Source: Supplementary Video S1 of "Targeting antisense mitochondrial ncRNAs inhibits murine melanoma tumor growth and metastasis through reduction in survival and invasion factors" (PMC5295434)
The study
The authors use antisense oligonucleotides (ASO) to knock down antisense noncoding mitochondrial RNAs in mouse melanoma cells and tumors, and test the same treatment on non-tumor mouse cells.

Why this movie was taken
It is part of the test on non-tumor cells. C2C12 mouse myoblasts were transfected with ASO-1560S, which targets these RNAs, then washed and induced to differentiate into myotubules in low-serum medium (5% horse serum, 4 days according to the methods). Companion videos show cells given a control oligonucleotide (ASO-C) or left untreated. Single-panel light microscopy view; no fluorescent marker is described, and the pinkish colour is not said to report anything. The first and last frames look like different fields or orientations, so the view may change. No clock or scale bar is visible; frame interval and scale are not stated.

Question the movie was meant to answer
What do the differentiated cells look like after this treatment, and what, if anything, do they do over time?

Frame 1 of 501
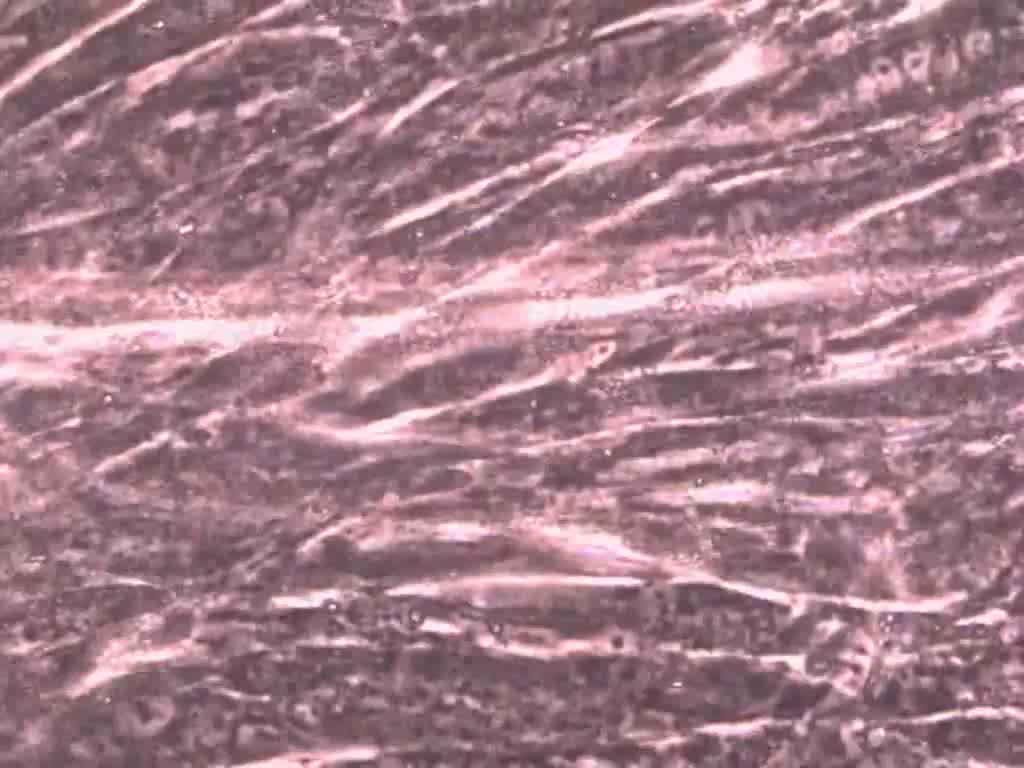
The C2C12 culture has become a dense sheet of elongated, largely parallel muscle cells, which suggests that many myoblasts survived the oligonucleotide treatment and went on to differentiate. C2C12 cells are mononucleated mouse myoblasts. From other work, serum withdrawal makes them leave the cell cycle, switch on myogenin, align and fuse into multinucleated myotubes. These build sarcomeres, and when mature enough some twitch spontaneously as calcium released from the sarcoplasmic reticulum lets myosin pull on actin.

ASO-1560S targets the antisense noncoding mitochondrial RNAs, whose loss is being tested as a way to harm melanoma cells. The question here is whether non-tumor cells can still build muscle after the same treatment, and whether that muscle does anything.

Long, thick cells, bright at their edges (probably phase contrast), run across the field and overlap or branch among flatter, darker cells. Near one edge, a row of rounded profiles with dark centres resembles nuclei lined up in a myotube, although fusion cannot be proven without a nuclear stain. The scattered small bright granules could be debris or vesicles, and I see no widespread rounding or detachment that would signal mass death. A single frame cannot show contraction; local, repeated shortening in later frames would.

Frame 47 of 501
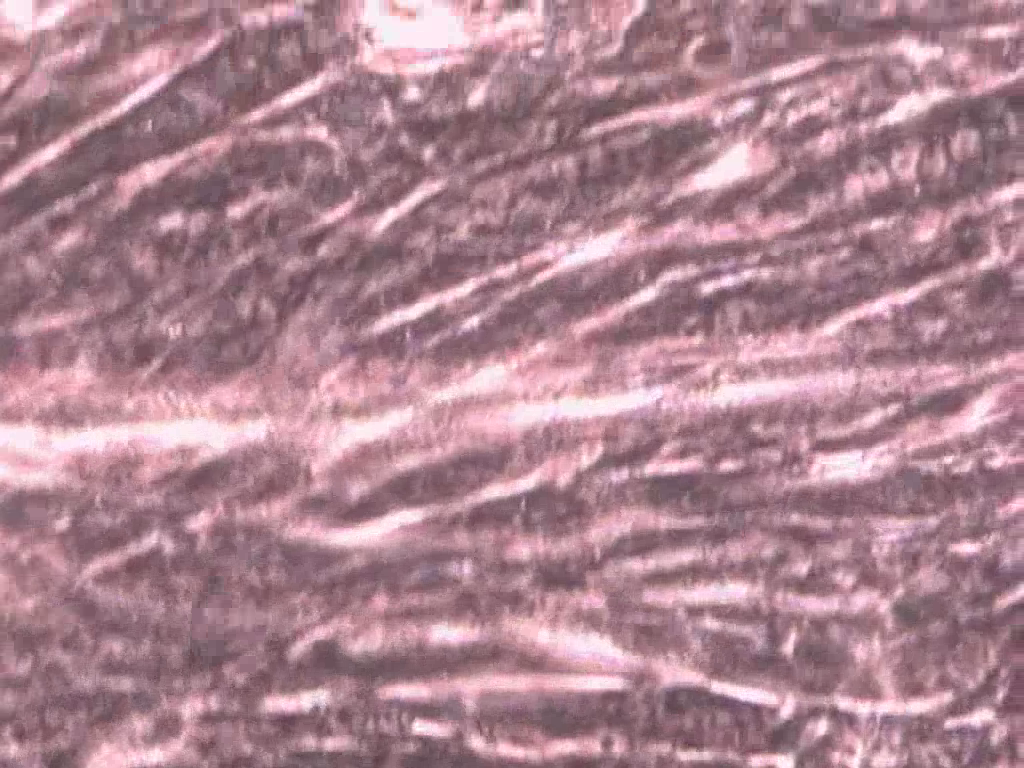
The myotubes are contracting, rhythmically and without pause. While the view is held still, the thick fibre twitches five times, about once every nine frames, and a sixth beat starts as the interval ends. At each beat its two ends are drawn toward each other while a stretch near its middle stays put, and neighbouring fibres, the row of nucleus-like profiles and the spindle-shaped cell are tugged by different amounts and in different directions. Shortening takes one or two frames and relaxation about four, after which every cell returns to its starting place. The excursions are small, roughly a fifth of the width of a nucleus-like profile.

Cells drawn inward from opposite sides of a still point cannot be a moving stage, so this is muscle shortening. It implies working sarcomeres and calcium release and reuptake fast enough for each beat, although neither is labelled. In other work C2C12 myotubes can contract spontaneously when left to differentiate (PMC6555731). At ordinary video speed the rate is about three beats per second. The fibres start together to within a frame or two, so they share a trigger or some pull their neighbours passively.

Near the end a common slide of the view is added. It brings in a very bright, thick body beside the fibres, possibly a rounded or piled-up cell, whose viability is unclear.

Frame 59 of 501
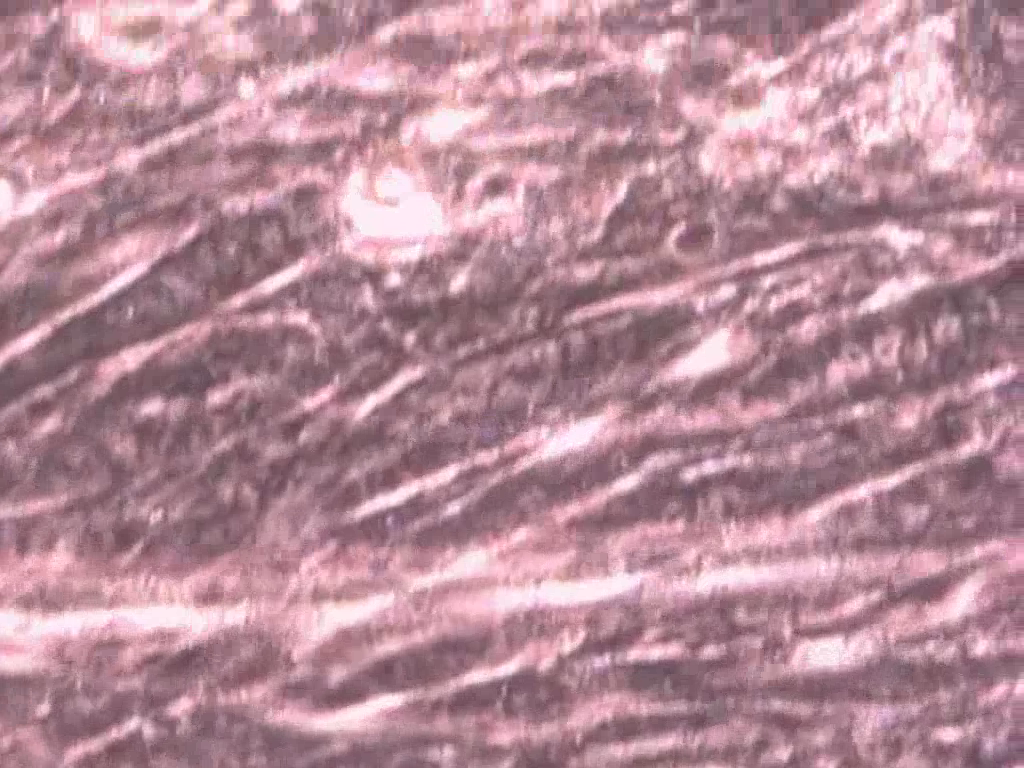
The myotubes keep beating while the view slides past. Two contractions fall in this interval, one at its start and one about nine frames later. Once the common slide is set aside, the ends of the thick fibre are again pulled toward each other, and the fibres nearby are dragged unevenly before relaxing. The rhythm seen while the view was still therefore continues.

The move brings in more of the culture, and it is less uniform than the first region. The very bright body is now seen whole as a compact, rounded mass. At each beat it is jerked along with the tissue around it, farther than many of the thin cells beside it, so it is attached to contracting muscle rather than floating. Near it lies a bright, granular patch without clear fibres, which is pulled too. These could be rounded or dying cells, thick piled-up cells, or a myotube that has torn partly free. Similar bright rounded masses are present in the companion movies of control-oligonucleotide and untreated cultures, so their presence alone cannot be blamed on ASO-1560S. Most of the sheet remains elongated and attached.

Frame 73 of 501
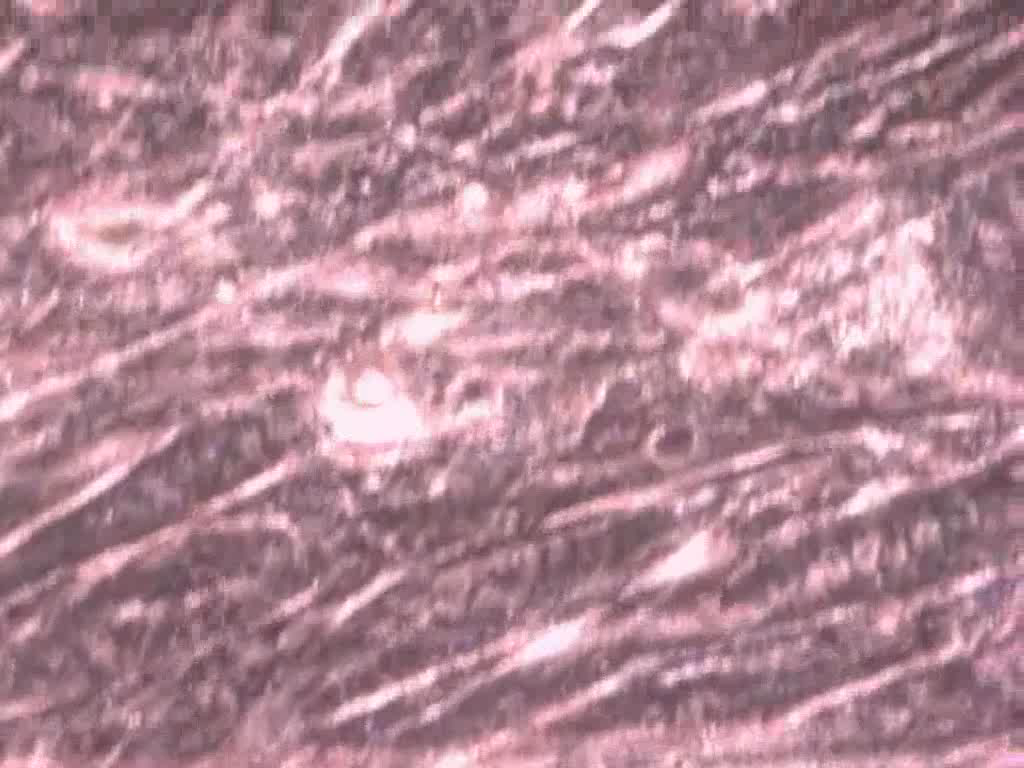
The muscle sheet contracts once here, about nine frames after the previous beat, while the view goes on sliding. The rounded bright mass, the granular patch and the ends of the thick fibre are displaced relative to the cells between them for a few frames, and then go back. So they do not simply slide together: the spacing changes briefly at the beat and is restored on relaxation, as expected when some fibres pull and others are dragged.

The newly exposed culture helps with the earlier question about damage. Beyond the bright granular patch, the cells are again elongated and mostly follow the same diagonal direction, with more small bright granules scattered among them. The rounded or piled-up material therefore looks like a local island within an attached, beating sheet, rather than the edge of a dying area. Repeated pulling on the mass is a possible reason for cells to round up there, but no cell is seen doing so. The granules could be debris from lost cells or vesicles, and their origin cannot be told here.

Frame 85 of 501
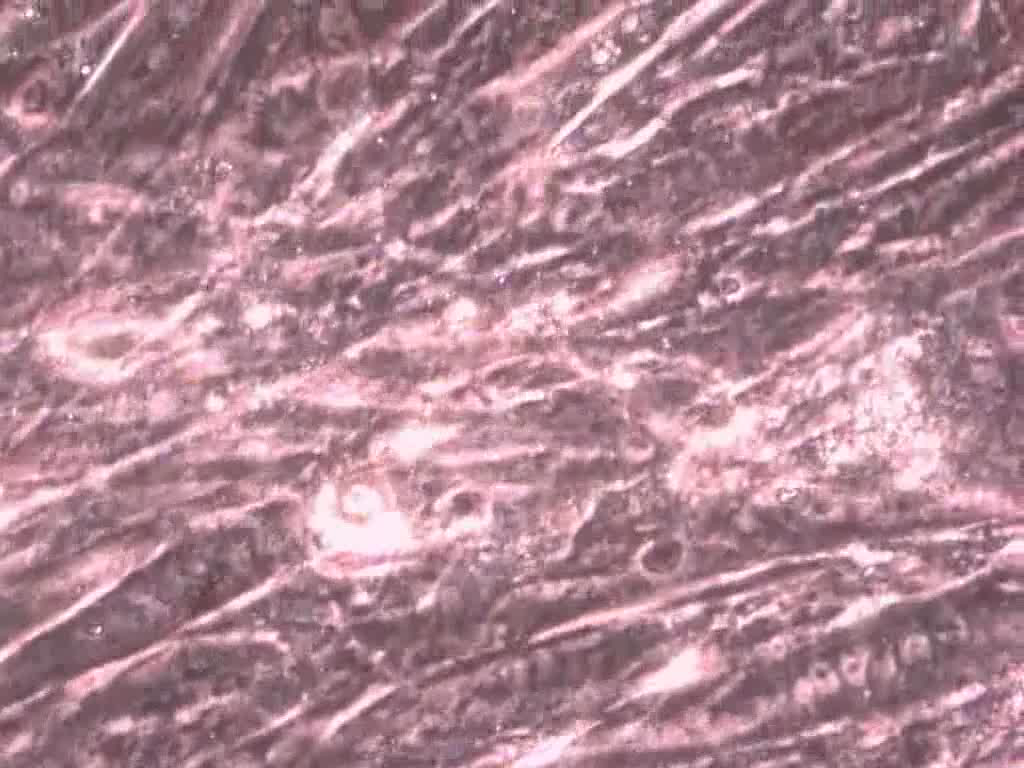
The muscle sheet beats twice here, and the near-pause midway is simply the rest between the two contractions. At each beat the bright granular patch is pulled along the direction of the fibres beside it, and a group of cells beyond it is drawn a different way, while thin cells between them move little. The patch moves as a coherent unit and recoils fully, so it is tied to contractile tissue, though whether it shortens itself or is dragged cannot be told.

The sharper view strengthens the case for differentiation. One broad fibre carries a row of closely spaced rounded profiles with bright rims and dots inside, probably the row noted at the start. That is how nuclei and their nucleoli would look in a myotube formed when several myoblasts fused and pooled their nuclei. Without a stain, packed separate cells or vacuoles remain possible, but the beating of the sheet makes mature myotubes the better reading.

The bright patch now resolves into many fine granules, which favours debris or vesicle-filled cells over a simple thick pile. Newly exposed cells beyond it are long, straight and attached, running more steeply, so alignment varies locally across the culture.

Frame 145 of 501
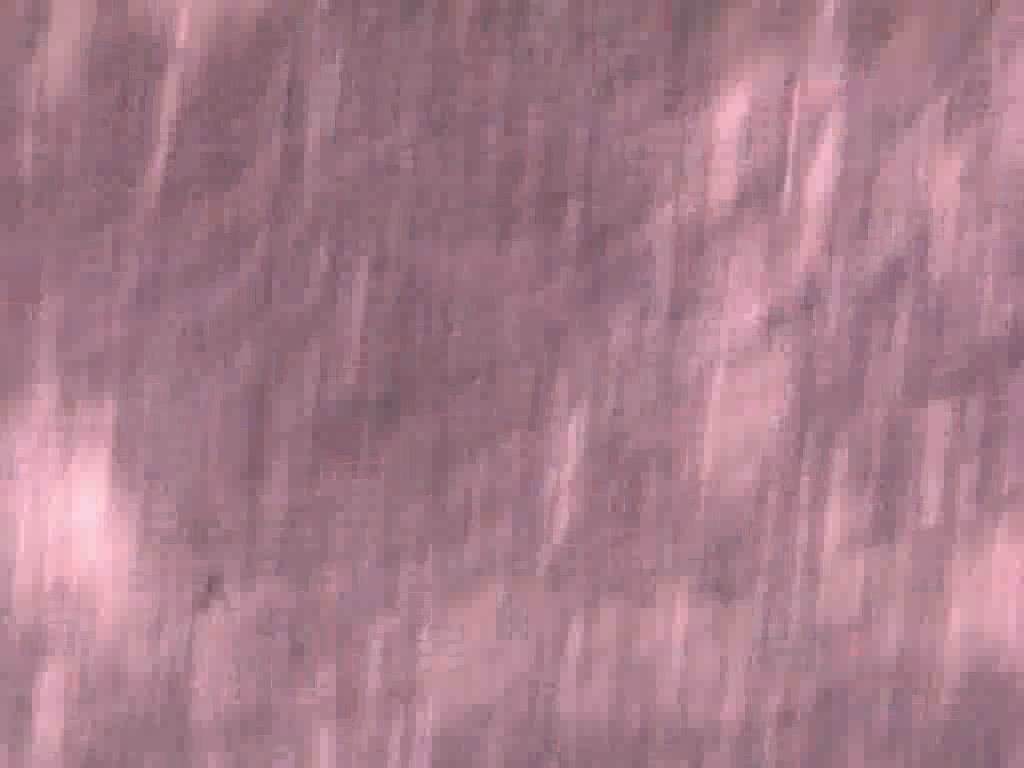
The muscle sheet goes on contracting, with six beats before the fast sweep and the same spacing of about nine frames. Each time, the granular patch and the fibres on one side of it are drawn along and recoil, and fibres farther off are tugged in other directions. Most of the field between them moves much less, so the pull is local, not a shift of the view. The final sweep smears every cell and says nothing about the muscle.

Before the sweep, the culture gives a second sign of probable fusion. A broad, dark, flat cell region beside the granular patch holds a cluster of rounded to angular bright-rimmed profiles, several with central dots, bunched together rather than in single file. In other myotube cultures, nuclei pooled by fusion first gather centrally, then microtubule motors spread them along the fibre. This cluster and the earlier row could therefore be two stages or two fibre shapes, though packed small cells or vacuoles remain possible. This flat region moves less than the patch at each beat, so it may be less contractile or more firmly anchored.

Another very bright mass and more granules appear among the fibres farther along, so such material is not confined to one island, as I suggested earlier. Such masses also occur in the companion control movies, so they need not reflect ASO-1560S.

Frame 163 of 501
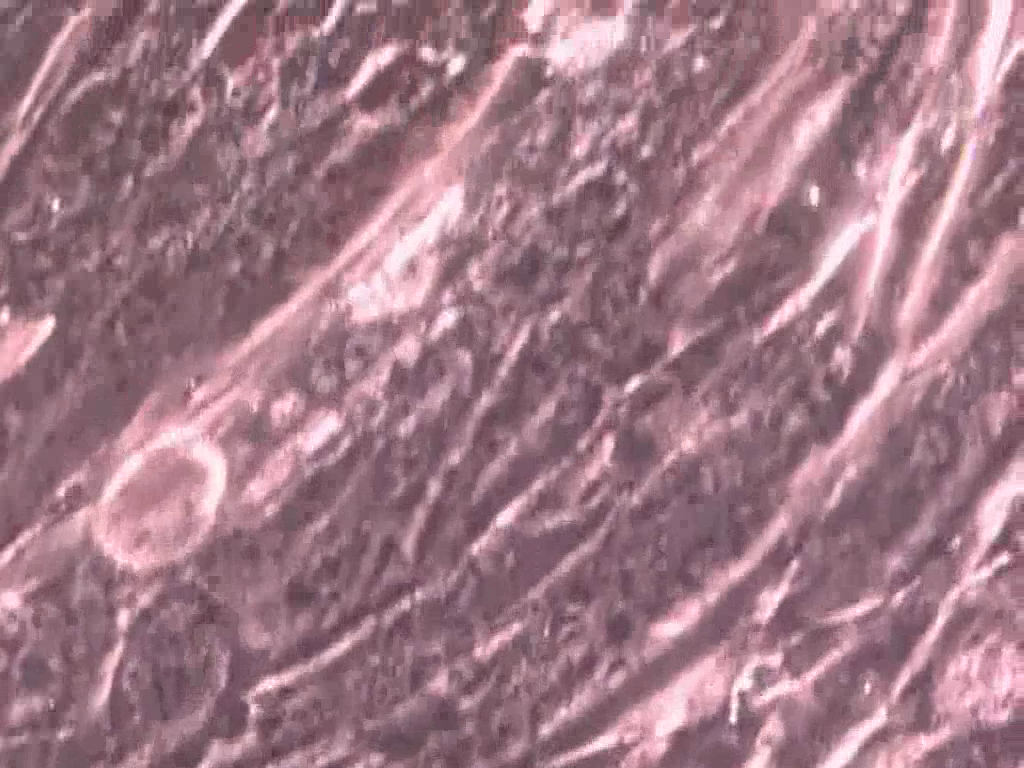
The new region is beating too. Once the fast sweep ends, one clear contraction occurs during the slow pan: the thick band of muscle carrying the large bright-rimmed round body is pulled relative to the cells on either side, then relaxes. It keeps to the earlier rhythm despite the change of place, so beating is not confined to the first area.

The fibres here are densely packed and bend together in shared arcs. In other C2C12 cultures, crowded spindle-shaped cells align by pressing against their neighbours, which brings them side by side for fusion. Small ring-shaped profiles cluster beside one long fibre, again resembling pooled nuclei, though still unproven.

The round body is several times wider than those nucleus-like profiles, so it is unlikely to be a nucleus. It keeps a smooth outline as it is pulled with the band, and may be a swollen or rounded cell, a large vacuole, or a myotube that lost its anchorage and retracted. A darker, granular round body lies next to it. Neither visibly rounds up, swells or bursts here, so these shapes formed earlier, and similar bodies in the companion control movies mean they cannot be assigned to ASO-1560S.

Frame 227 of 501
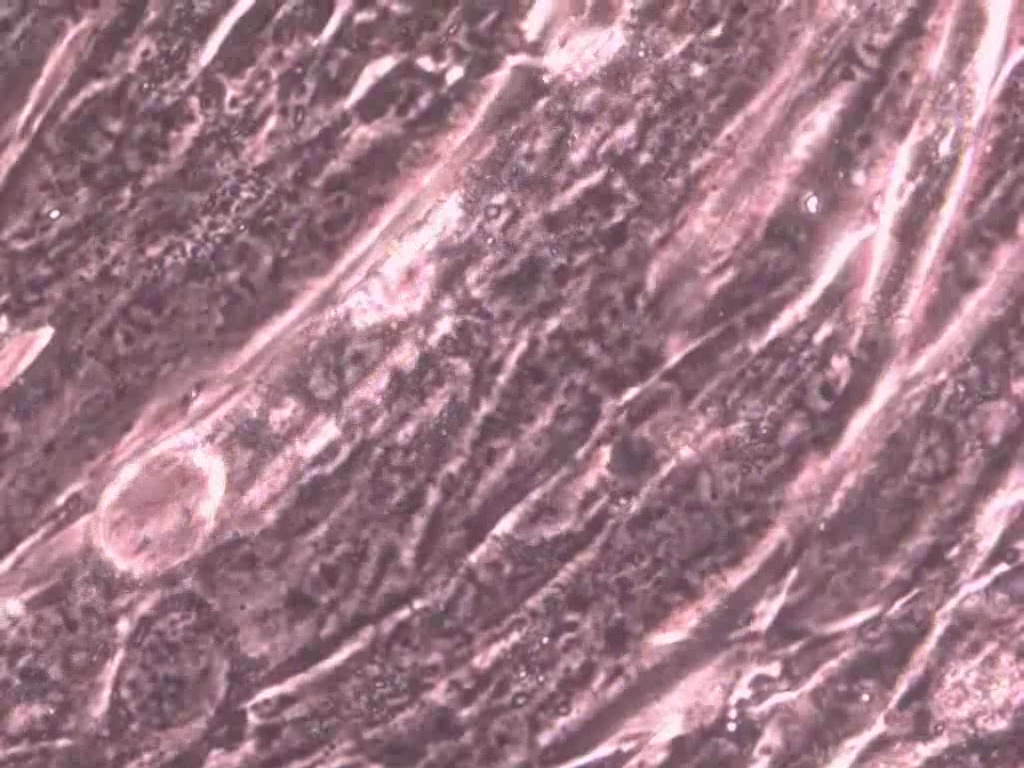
The muscle contracts steadily here, and with the view nearly stationary this is a clean view of it. Seven beats pass at intervals of about nine frames, and an eighth begins at the end. The thick band is the main mover: at each beat the fibre, the round body and the dotted nucleus-like profile beside it jump together by roughly a fifth of a nucleus width within one or two frames, and creep back over about four. The darker granular round body just beside the band moves only about a third as far, and cells on the far side of the fibre hardly move. A shift of the view would move all of them equally.

The regular repeats and full recoil suggest an electrically or calcium-driven rhythm that the cells can sustain. Moving parts of the field start together to within a frame, so thinner cells nearby are either triggered together or pulled passively.

The clearer view shows a round profile beside the thick fibre with several dots inside, as a mouse nucleus with prominent nucleoli would look. Fine granules fill the surrounding cytoplasm; they could be vesicles or other organelles, but no sarcomere striations can be made out at this resolution. The large round body keeps its outline through every beat, and neither it nor its granular neighbour swells, bursts or detaches, so they are not visibly dying.

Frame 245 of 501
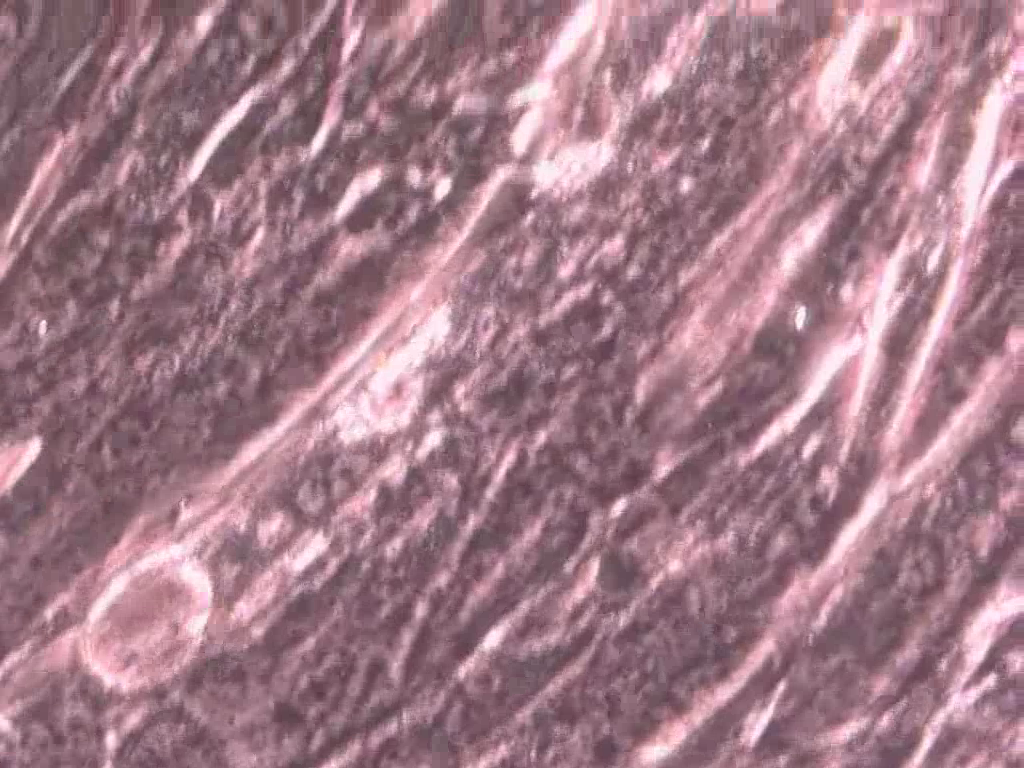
The thick band contracts again here, on top of a slow slide of the view. One full beat comes midway and another is just starting as the interval ends. At the midway beat the band, the large round body and the dotted, nucleus-like profile move farther than the straight fibres and the cells on the far side, then spring back over the next few frames. The slide itself, which carries every cell equally, is a movement of the view; the uneven part is muscle shortening. The timing fits the roughly nine-frame rhythm of the earlier beats.

The move exposes more of the thick fibre's far end. It narrows to a thin tip beside a bright granular patch and a forked, bright-edged cell. This could be where a myotube anchors or meets a neighbour, but fusion between them cannot be judged. The large round body is carried with the contracting band and keeps its smooth outline, so it is mechanically joined to the muscle and gives no sign of active swelling or bursting.

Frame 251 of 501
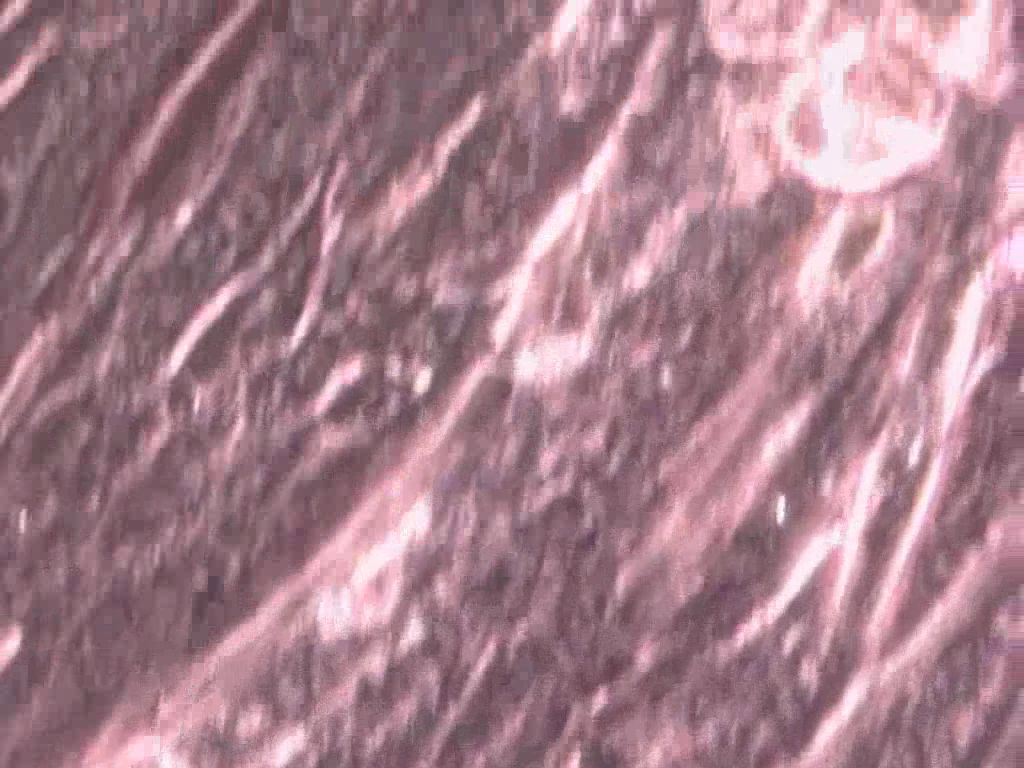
The thick band beats once in this short interval, right at its start and on schedule. Although the view is sliding quickly, the band and its round body are displaced relative to the straight fibres and recoil over the next two or three frames. The smear of the slide hides the finer detail, and the softened outline of the large round body as it leaves the view is not a change in the cell.

The forked cell now appears whole: it is long, tapers away from the thick fibre and lies almost in line with it. Two elongated cells meeting tip to tip would suit end-to-end fusion, which is known in other myotube cultures, but no membrane merging can be seen.

Farther along lies a very bright, lobed mass with rounded, bright-rimmed compartments. Its brightness suggests thick, rounded material, probably clustered or dying cells or a retracted myotube. Elongated fibres persist right beside it, so any damage again looks local, and its link to ASO-1560S remains open.

